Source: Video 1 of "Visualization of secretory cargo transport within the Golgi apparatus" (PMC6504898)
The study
The authors use fast, high-resolution confocal microscopy (SCLIM) in living budding yeast, Saccharomyces cerevisiae, whose Golgi cisternae are not stacked but scattered in the cytoplasm. They follow Golgi resident proteins and, in other movies, secretory cargo over time.

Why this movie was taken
It is part of the basic description of Golgi cisternae, without cargo. A wild-type cell expresses three markers: Mnn9-mCherry (red, cis-Golgi), Sys1-2xGFP (green, trans-Golgi) and Sec7-iRFP (blue, trans-Golgi network, TGN). The single panel is a close-up, merged three-colour 3D rendering, reconstructed from a stack of optical slices at each time point. The related figures use 31 slices, 100 or 200 nm apart, every 6.25 or 4.7 s; which setting applies to this file is not stated. No clock or scale bar is visible in the supplied frames. The small coloured X/Y/Z arrows at lower left are orientation axes, not signal.

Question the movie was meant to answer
How do the three marker signals in a single Golgi cisterna behave over time, and how are they arranged relative to one another?

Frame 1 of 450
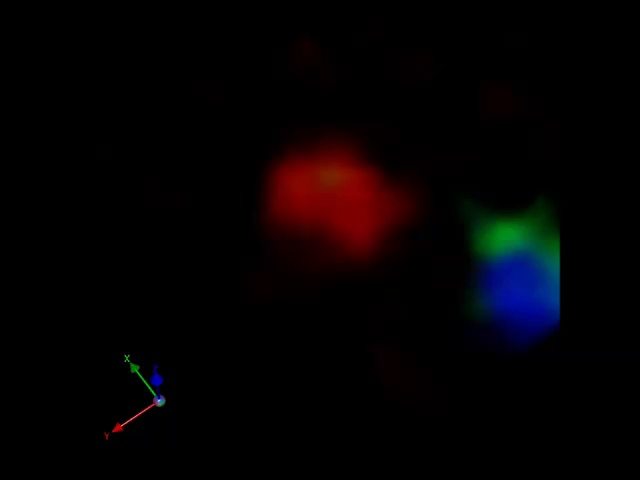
The budding yeast Golgi works as separate cisternae scattered through the cytoplasm, so each can be followed without neighbours stacked against it. Three proteins report a cisterna's identity. Mnn9, a mannosyltransferase subunit that extends N-linked glycans, marks cis membrane. Sys1, a membrane protein that helps bring the GTPase Arl3 to late Golgi, marks trans. Sec7, which activates Arf1 and is recruited from the cytosol, marks the TGN, where carriers form. Earlier live imaging in yeast showed single cisternae losing early residents while gaining late ones, probably because COPI vesicles return early enzymes to younger cisternae as late proteins arrive. This movie asks how three such stages follow one another in one cisterna, and whether their markers mix or occupy separate zones.

At the start, the central cisterna is in a cis state: Mnn9 fills its irregular, lobed body and Sec7 is not detectable. A small, weak patch of Sys1 signal overlaps the Mnn9 near one edge, possibly the first trans protein arriving, though overlap along the line of sight could produce it too. A separate neighbour, cut off by the edge of the volume, is already late, with no evident Mnn9. Its Sys1 and Sec7 lie largely side by side, suggesting that trans and TGN proteins can occupy distinct zones of one compartment.

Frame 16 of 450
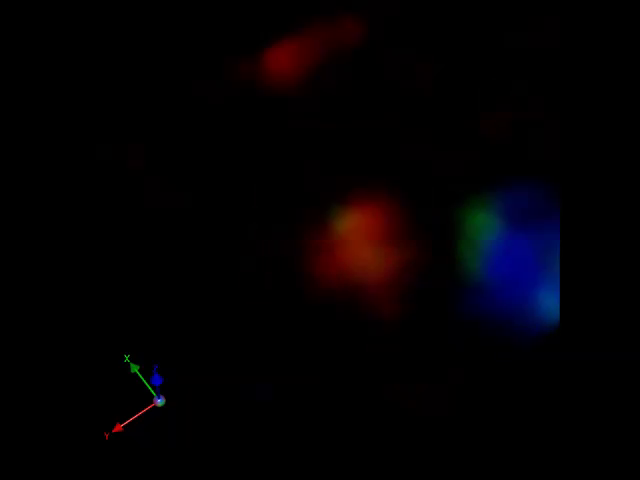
The central cisterna is starting to take on trans character while it is still largely cis. Sys1 now shows in two places: the patch at the rim, part of which projects just beyond the Mnn9 signal, and a fainter, broader area across the middle. Its persistence and spread favour real arrival of Sys1 over chance overlap along the line of sight. The cisterna has contracted, and its Mnn9 has fallen to about half in total although the brightest part has hardly dimmed. That fits early retrieval of cis enzymes, but a lobe of the earlier broad body could instead have separated, turned away or left the volume. Sec7 is still undetectable, so Sys1 appears before the TGN machinery here. The rim patch hints that Sys1 first gathers in a zone, perhaps where vesicles from older cisternae fuse, rather than mixing evenly.

In the late neighbour, Sys1 has fallen to under half while Sec7 remains extensive, consistent with progress toward TGN. A second, elongated Mnn9-positive cisterna has appeared farther off, probably by drifting into the volume.

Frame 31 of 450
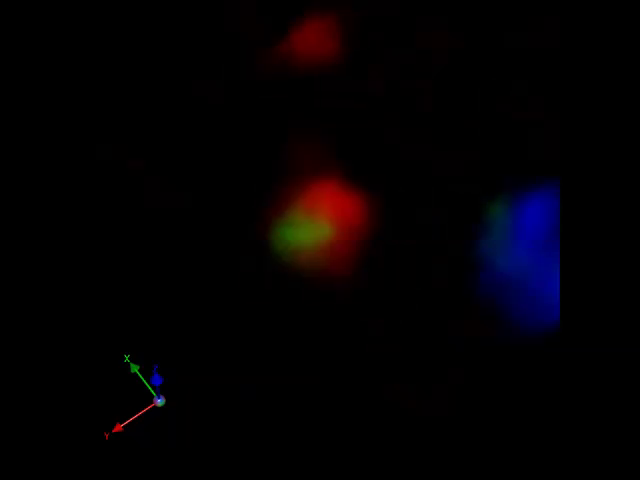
The central cisterna is now clearly in cis-to-trans transition, with both identities present but largely in separate zones. Sys1 has gone from weak patches to a strong domain on one flank, while Mnn9 is concentrated on the opposite side. They overlap where the zones meet, and Sec7 is still undetectable. New Sys1 is probably delivered to, or retained in, one membrane region faster than it mixes with Mnn9. Lipid differences or protein clustering could maintain such a boundary, though a docked trans-positive membrane too close to resolve could look similar. In other work, Sys1 also enters early cisternae in small regions that stay segregated from the cis protein (PMC5047698).

Mnn9 is brighter within its zone, but the total over the cisterna remains little more than half of what it was at the start. It has been gathered into a smaller area rather than restored, so the early loss may be real and is not undone. Sys1 is therefore building up while a large share of Mnn9 is still present.

In the late neighbour, Sys1 has faded to a faint margin while Sec7 remains strong, supporting progress toward a TGN state, although its drift out of the volume may hide some Sys1. The distant cisterna is more compact and still has only Mnn9.

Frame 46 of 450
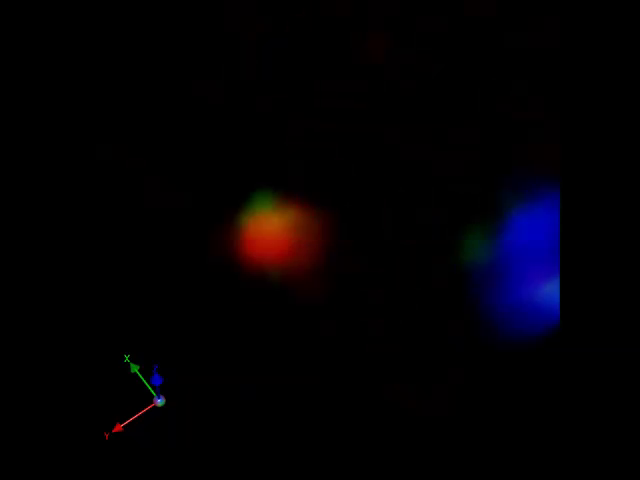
The central cisterna remains in cis-to-trans transition, and its two zones have moved together. As the cisterna shifted and became more compact, Sys1 stayed attached to the Mnn9 body but now caps a different side, with a broad overlap between them. Tumbling of the whole cisterna, or Sys1 redistributing within its membrane, could explain this. Their shared movement favours one compartment over a chance overlap, although a tethered trans membrane is still possible. The Sys1-only area is smaller, and both Sys1 and Mnn9 are close to their previous totals, so the exchange has paused rather than advanced; Sec7 is still undetectable. Part of the Sys1 zone may simply lie behind Mnn9 in this view.

The late neighbour is still dominated by Sec7, and its Sys1 remains only about an eighth of the starting amount. A faint Sys1 spot now bulges from its flank; it could be a budding fragment or a carrier recycling Sys1. A brighter Sys1 patch at the cut edge also carries a trace of Mnn9, so it may belong to another, younger compartment lying across that edge. The distant Mnn9 cisterna has disappeared, probably by leaving the volume.

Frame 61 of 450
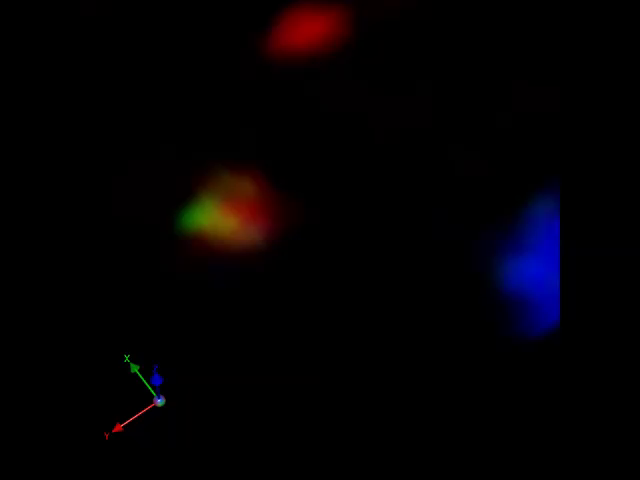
The central cisterna has moved further into its trans stage: Sys1 now reaches through much of the Mnn9 body while still forming a nearly pure tip on one flank. Mnn9 has weakened and is clearest on the side away from that tip. Rising Sys1 with falling Mnn9 is what maturation predicts, with COPI vesicles probably retrieving Mnn9 as Sys1 is delivered. Mnn9's earlier brightening reflected compaction more than recovery, and its total is now below half of the starting amount, so a net loss is becoming likely, although orientation and depth still limit that comparison. The broad overlap suggests that the zones are mixing or interleaving, although their depth along the line of sight is unresolved. A very faint Sec7 tint at the edge opposite the Sys1 tip may be the first recruitment of TGN machinery, but is too weak to call.

The late neighbour keeps strong Sec7 with only a trace of overlapping Sys1. Its Sys1 spot is gone, by fusion, departure or drift. A separate cisterna with only Mnn9 has entered the volume, possibly the one seen earlier.

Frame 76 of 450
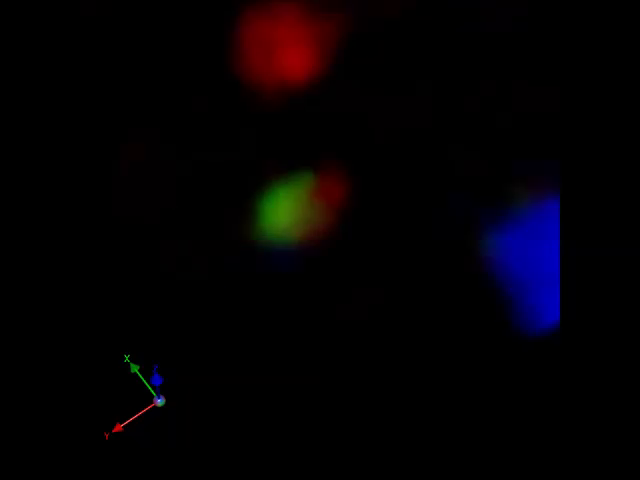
The central cisterna has switched its balance from cis to trans. Sys1 now fills most of its body, and Mnn9 has shrunk to a dim lobe on one side plus a weak overlap where the zones meet. Total Mnn9 has roughly halved in this one step, to about a fifth of the starting amount, while Sys1 has risen again. The neighbouring Mnn9-only cisterna, now further into the volume, remains bright, so general bleaching is unlikely to explain the loss. Retrieval of Mnn9, probably in COPI vesicles, therefore seems to be outpacing its supply, although rotation could hide some of it. In other work, removing COPI blocks this Mnn9-to-Sys1 transition (PMC5047698).

The remaining Mnn9 is concentrated apart from Sys1 rather than thinned evenly, suggesting that cis proteins gather in a shrinking zone before leaving. A very faint Sec7 signal lies just beyond the Sys1 edge, away from the Mnn9 lobe. It could be the first TGN recruitment, but is still too weak to call.

The late neighbour remains Sec7-rich, with only traces of Sys1 at its margin.

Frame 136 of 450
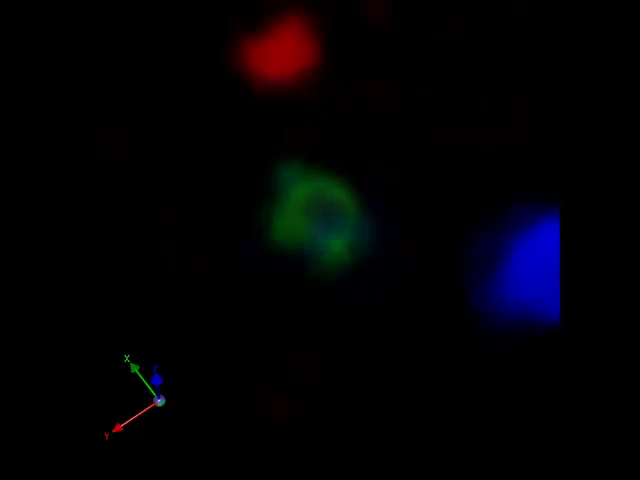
The central cisterna has completed its cis-to-trans switch and is probably beginning to recruit TGN machinery. Mnn9 shrank to a thin rim beside Sys1, then became undetectable and stayed so as the cisterna changed shape, making rotation an unlikely explanation. The nearby Mnn9 cisterna remains bright, so the loss is local, as expected if COPI vesicles retrieve cis enzymes from this cisterna. No separate Mnn9 body is seen leaving, which weakens the docked-membrane alternative.

Sys1 first held the whole body strongly, then opened into a dimmer, ring-like arrangement. Weak Sec7 now shows in the ring's centre and along its flank, more convincing than the earlier traces. Sec7 probably binds from the cytosol where the membrane's Arf1 and lipid state have become permissive. The gap could be a fenestration, a cup seen face-on, or a Sys1-poor zone. Sys1's dimming may reflect spreading rather than removal.

The late neighbour remains Sec7-rich.

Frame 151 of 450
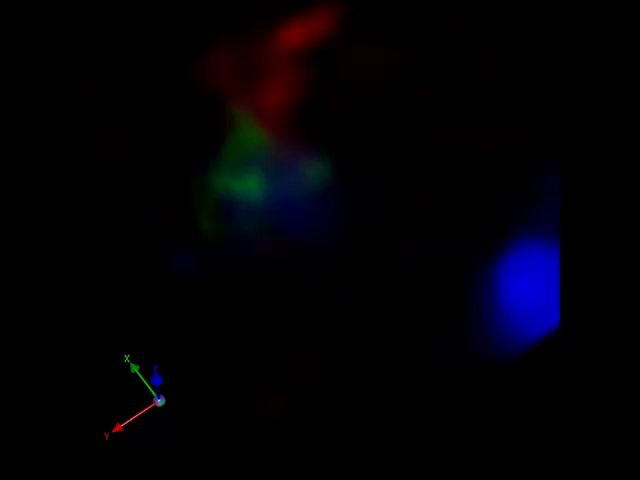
The central cisterna is now recruiting TGN machinery, supporting the earlier tentative call. Sec7, still weak, has spread from the ring's centre and flank into a broader zone on the side away from the Mnn9 cisterna. The Sys1 ring has broken up into a larger irregular domain and a small separate patch, with Sec7 between and below them and overlapping at their edges. Sec7 therefore seems to build up first where Sys1 is sparse, probably on membrane whose Arf1 and lipid state already favour binding, before Sys1 has left.

The neighbouring Mnn9 cisterna has stretched into dimmer, branched lobes, and the two compartments now meet or nearly meet. Its dimming probably reflects thinning over a larger shape. Such closeness could ease retrieval of late-stage leftovers or delivery of Sys1 to the younger cisterna, but it may be chance. Mnn9 stays at the contact side, so this is not evidence that the central cisterna has regained cis identity.

The late neighbour has become more compact but remains strongly Sec7-positive.

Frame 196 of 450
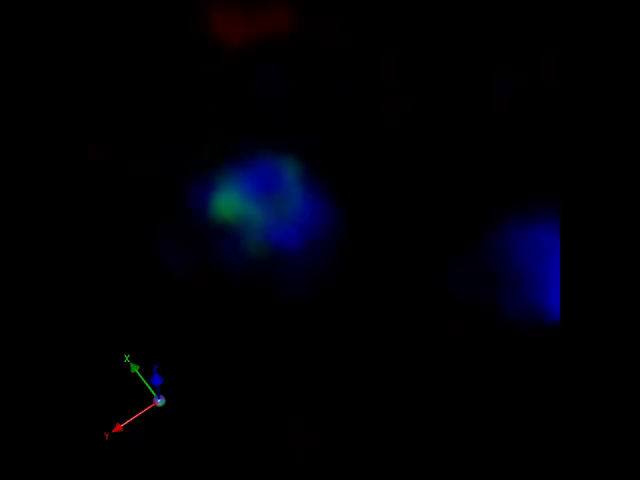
The central cisterna is crossing from trans to TGN: Sec7 has more than tripled in total, from a weak haze to dominating most of its body, while Sys1 has passed its maximum and begun to fall. As Sec7 first rose sharply, Sys1 also rose to its highest level so far, as a strong band curved around a Sec7-rich hollow and overlapping Sec7 along much of its length. Sys1 then dropped to about half and became one flank patch with thin strands bordering Sec7-rich areas. Sec7 is therefore not confined to Sys1-poor membrane: the two proteins shared much of the body before separating again. In other work, a positive feedback interaction with active Arf1 stabilizes Sec7 on the membrane (PMC10690275); such feedback could drive this rise. Sys1 is probably starting to be recycled. Midway, a small Sys1 spot stood off one flank on a faint strand, which could be a tubule or forming carrier, but it was gone at the next time point without being followed.

The Mnn9 cisterna has pulled away and, right after the close approach, lost most of its signal in one step. It carries no evident Sys1, so this is not visible maturation; exit in depth, spreading or real loss of Mnn9 are all possible. No Mnn9 appeared on the central cisterna, so marker transfer between them was not seen.

The late neighbour held strong Sec7 until late in the interval, then dimmed and receded toward the cut edge. It may be losing Sec7 as TGN membrane is consumed into carriers, but drift out of the volume is equally possible.

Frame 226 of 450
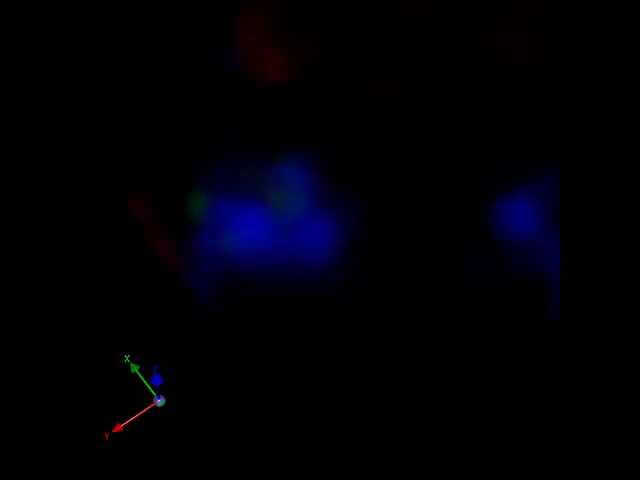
The central cisterna is now in an essentially TGN state: Sec7 fills a broad, lobed body, while Sys1 has fallen to faint remnants. Sys1 did not simply shrink in place. It first spread along one flank and overlapped broadly with Sec7 without any fall in total, then dropped in a single step to about a quarter, leaving a small spot at the edge and a weak patch within a Sec7 lobe. Trans and TGN proteins therefore share the compartment for a time, with Sec7 strongest where little Sys1 remains once Sys1 has fallen. Sys1 is probably being returned to younger cisternae in vesicles. The edge spot could be a last retrieval zone or a departing fragment, but no carrier is resolved.

A thin, faint Mnn9 strand is now clear just beyond that flank, where only a weak trace lay before. It is apart from the dim Mnn9 cisterna and is probably another early compartment nearby.

The late neighbour returned as a compact Sec7 body before dimming again. It moved away from the cut edge, yet its total Sec7 did not rise back from well under half of its earlier level, so genuine Sec7 release looks more likely than drift alone, although it remains partly cut off.

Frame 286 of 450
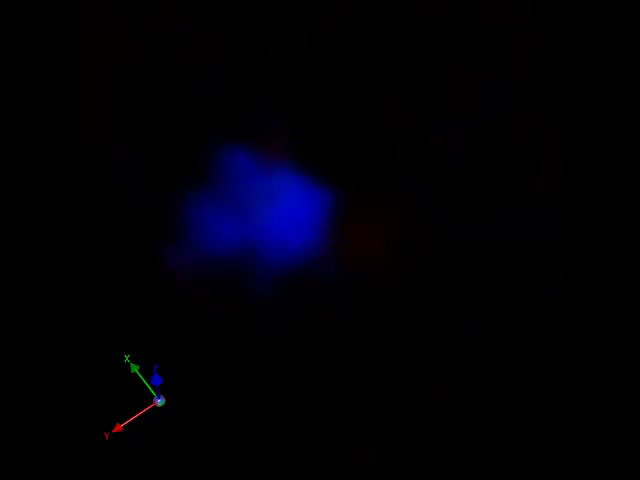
The central cisterna has matured into a nearly pure TGN compartment. Sec7 now fills its body more continuously and has brightened, especially in one lobe, while Sys1 is almost undetectable. Total Sec7 has risen by about 40% with little change in the area it covers, so compaction is a poor explanation and continued Sec7 recruitment, perhaps through Arf1 feedback, a better one. Sys1 did not fade smoothly: after nearly vanishing, it reappeared at one time point as two patches along one edge, overlapping Sec7, then was almost lost again. These were probably residual Sys1 clusters turned into view or gathered before retrieval, rather than a return to trans identity, since Sec7 stayed strong throughout. In other work, some Sys1 stays on cisternae until late and may partly recycle by a late AP-1/Ent5 route (PMC12458367). No departing Sys1 carrier is followed.

The late neighbour faded, stretched into a faint streak and disappeared. Because it stayed far weaker than before even as it lay farther inside the cut edge, genuine Sec7 release now looks more likely, probably as TGN membrane breaks up into carriers, although exit in depth remains possible.

The Mnn9 cisterna has left view or faded. The thin Mnn9 strand beside the central cisterna reappeared once in the same place and was then nearly lost, so it may be a structure that stays there; other faint Mnn9 traces are probably passing early membranes.

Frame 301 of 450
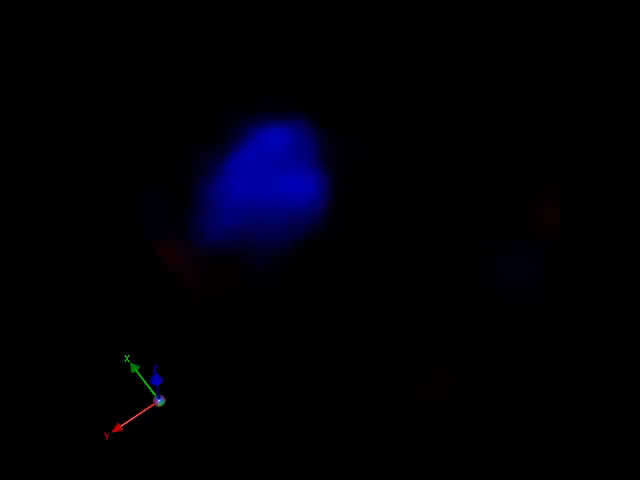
The central cisterna remains in its TGN stage, with Sec7 binding and release roughly balanced over this step. Its separate lobes have drawn together into a more compact body, and Sec7 is spread more evenly across it. The formerly brightest lobe is slightly dimmer while total Sec7 is almost unchanged, which fits redistribution or a change in orientation and is not evidence of Sec7 release. TGN carriers may already be forming, but no Sec7-positive fragment is seen leaving.

Sys1 is now undetectable, so its recovery as patches earlier was transient and trans identity has not returned.

A faint Mnn9 trace is again visible at the place where the thin strand lay earlier, while the trace on the other side has gone. The first therefore looks like a structure that stays put beside the cisterna, and the second like a passing early membrane; neither overlaps the Sec7 body as leftover cis enzyme would. A very weak Sec7 patch lies where the late neighbour used to be and is too faint to identify.

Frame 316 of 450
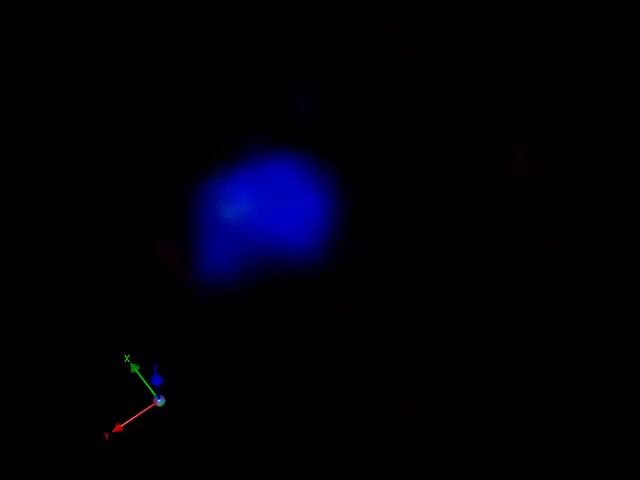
The central cisterna is still in its TGN stage and has not begun a net loss of Sec7. Total Sec7 has in fact risen by about a fifth, to its highest level so far, in a broad rounded body, and a dimmer lobe now extends from one side. This points to continued net recruitment and supports the earlier dimming of one lobe as redistribution rather than release. The new lobe could be TGN membrane being drawn out before carriers form, but a change in orientation would look similar, and it remains continuous with the body.

A small, faint Sys1 patch overlaps Sec7 where the lobe joins the body, so Sys1's disappearance in the last note did not mean its complete removal. Because Sec7 remains high, this is probably a residual cluster gathering or turning into view, although a small fresh delivery is possible. It does not show a return to trans identity.

The nearby Mnn9 trace has dimmed without any Mnn9 appearing on the cisterna, and the distant, weak Sec7 patch is nearly gone.

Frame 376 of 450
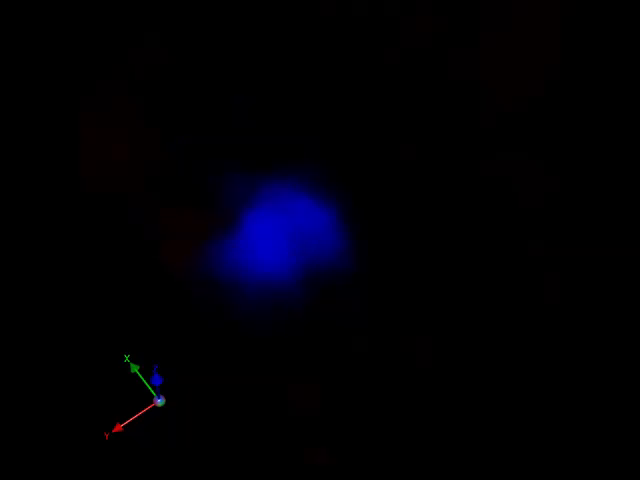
The central cisterna is still a TGN compartment, but its Sec7 has passed its maximum and its Sec7-positive area is beginning to shrink. Total Sec7 dipped a little at the start of the interval and then held while the body stayed broad. Late on, the body narrowed into a bright lobe joined to a dimmer one, with a notch between them and faint Sec7 around the edges, and the total fell to about three quarters of the maximum. Peak Sec7 remains similar, so the membrane may be losing area to carriers while Sec7 stays concentrated on what is left. Compaction alone would not lower the total, but rotation or movement in depth could, and the faint Sec7 patches seen briefly nearby are too weak to call carriers.

The residual Sys1 next appeared as a dim spot just outside the Sec7 edge, then was nearly undetectable. This fits late retrieval from a separate zone, but its departure was not followed.

The weak Mnn9 trace keeps returning beside the same flank without spreading onto the cisterna. It reappears at almost the same place in the cell, so it is more likely a structure staying there than membranes passing by.

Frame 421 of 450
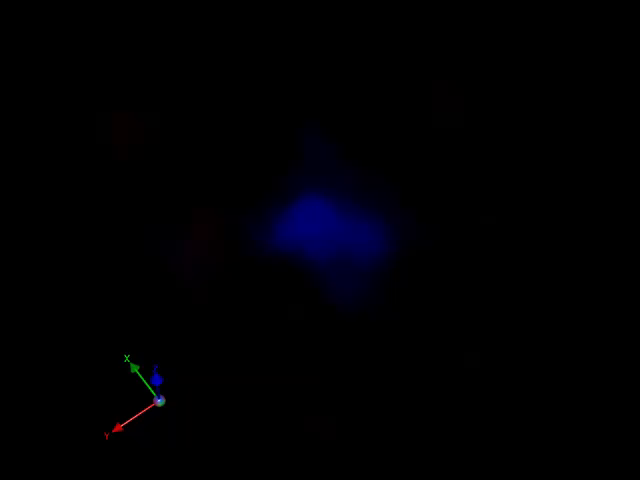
The central cisterna has left its TGN plateau and is losing Sec7, so the narrowing in the last note probably was the start of late-stage decline. Sec7's peak and total fell sharply in one step, the total to about half, as the compact body opened into an arch, then changed little while the membrane became three-lobed. It has since drawn into a smaller core with faint extensions, with a further drop in total. Compaction alone should concentrate the signal, so dimming together with shrinkage favours real loss. The cisterna also shifted during the abrupt drop, so partial movement in depth could account for some of it. Bleaching fits such a step poorly, but no second Sec7-positive cisterna is left in view as a control.

In other work, Sec7-positive compartments shrink and vanish as their clathrin signal breaks into tubules and small dots (PMC6703704); weakening Arf1 feedback would probably return Sec7 to the cytosol. The arms may be membrane being drawn into carriers, but none is seen detaching.

Sys1 is undetectable. The faint Mnn9 trace stayed almost where it was while the cisterna moved away, so a gap has opened between them. It did not follow the cisterna and never spread onto it, which argues against a tether, and neither earlier identity is returning.

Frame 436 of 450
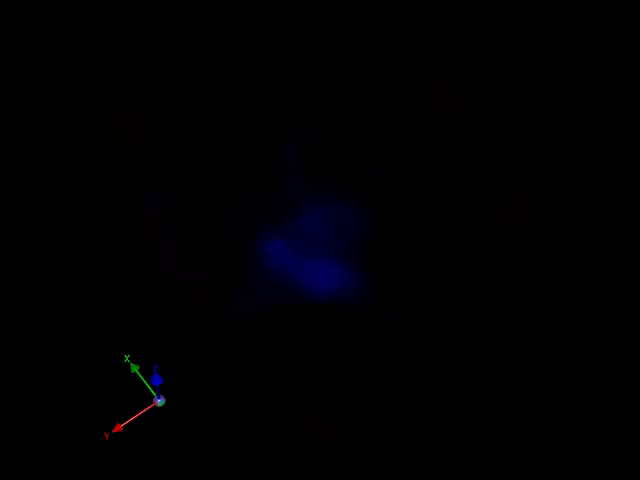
The central cisterna is continuing to lose Sec7, and its TGN membrane now looks close to breaking up. The single core has given way to two weaker Sec7 foci joined by a dim bridge, with a broad, faint area beside them. The strongest focus now lies near where there was only a faint extension before, so Sec7 has been rearranged, or the cisterna has turned, as well as lost. Peak Sec7 has fallen again without an equally bright area appearing elsewhere, which supports release to the cytosol as Arf1 activity probably declines, although spreading of the membrane, movement in depth or bleaching could contribute.

The two foci could be the last Sec7-retaining domains between regions already drawn into carriers, but they remain connected and no carrier is seen detaching.

Sys1 is still undetectable, and the lingering Mnn9 trace beside the cisterna has faded almost completely, so this compartment is ending its TGN stage without regaining an earlier identity.

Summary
Budding yeast Golgi cisternae probably change identity by exchanging proteins. COPI vesicles are thought to retrieve early residents while later ones arrive, and Sec7 binds from the cytosol with help from Arf1 feedback. The file holds 30 time points, each shown for 15 frames. At the 4.7 or 6.25 s spacing of the related figures it would cover about 2.3–3 min, but the real interval is not stated, so times are frame numbers.

The central cisterna began with strong Mnn9, a weak Sys1 patch and no detectable Sec7 (frame 1). Its total Mnn9 halved by 16 as it contracted, was a fifth of the start at 76 and near background by 106. Sys1 formed a distinct domain by 31, dominated by 76 and peaked at 166. Weak Sec7 was clear within the Sys1 ring by 136, dominated by 196 and peaked at 316. Sys1 halved between 166 and 181 and was down to remnants at 226. Sec7 was three quarters of its maximum at 376, halved at the next time point (391), and was left as two weak, connected foci at 436. This probably reflects Sec7 release as TGN membrane is used for carriers, but none was resolved leaving, and movement in depth may contribute. An older neighbour, already Sys1- and Sec7-positive at frame 1, lost Sys1 and later faded.

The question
The movie answers the order of markers clearly for this one cisterna: Mnn9, then Sys1, then Sec7. Mnn9 and Sys1 overlapped in time, as did Sys1 and Sec7, but Mnn9 was almost gone before Sec7 was clear. Other work likewise finds that Sec7 accumulates after Mnn9 disappears, with Mnn9 and Sys1 peaks about 46 s apart on average (PMC5047698). Mnn9 never returned to the body.

It answers their arrangement only partly. Mnn9 and Sys1 occupied opposite sides at 31 and overlapped broadly at 46 and 61; the last Mnn9 was a rim beside Sys1 at 91. Sec7 lay beside Sys1 at 151, overlapped it at 166 and 181, and filled a hollow bordered by Sys1 at 196. Segregation was therefore partial and changed from one time point to the next. Rotation, line-of-sight overlap and limited resolution leave the true boundaries uncertain. The movie shows neither vesicles nor cargo, so it does not reveal how the markers were exchanged. One cisterna is a single example.

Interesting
Sys1 doubled between 151 and 166, when Sec7 was already rising, nearly vanished by 241, returned at one time point (256) as two patches and showed again weakly at 316. Other work proposes that Sys1 uses both an intermediate and a late recycling pathway, with some remaining until late (PMC12458367). Late deliveries, residual clusters or orientation could each explain the reappearances. I am moderately sure of them, but not of their cause. Volume-integrated Sys1 over many cisternae, with photoactivated Sys1 to separate old from new, would test this.

As Sec7 fell between 376 and 421, the compact body opened into an arch, then became three-lobed, with two foci by 436. TGN membrane may fragment into domains as Sec7 leaves. I am fairly sure of the shape change, less so of fragmentation. Imaging Sec7 with clathrin adaptors and a Sec7-independent membrane marker would distinguish them.

A faint Mnn9 strand recurred beside the TGN body from about 226, with weaker traces from 181, until 421. It stayed in nearly the same place while the cisterna moved away from it by 391, so it was probably not tethered to this cisterna. It may be a stationary early compartment, part of the ER, or one lying mostly outside the volume. Imaging the whole cell with an ER marker would tell which.

The separate Mnn9 cisterna came very close to the central one at 151 and lost most of its signal by 166, without gaining Sys1. Exit in depth is the simplest explanation, but loss of Mnn9 after contact is not excluded; a deeper volume would decide.

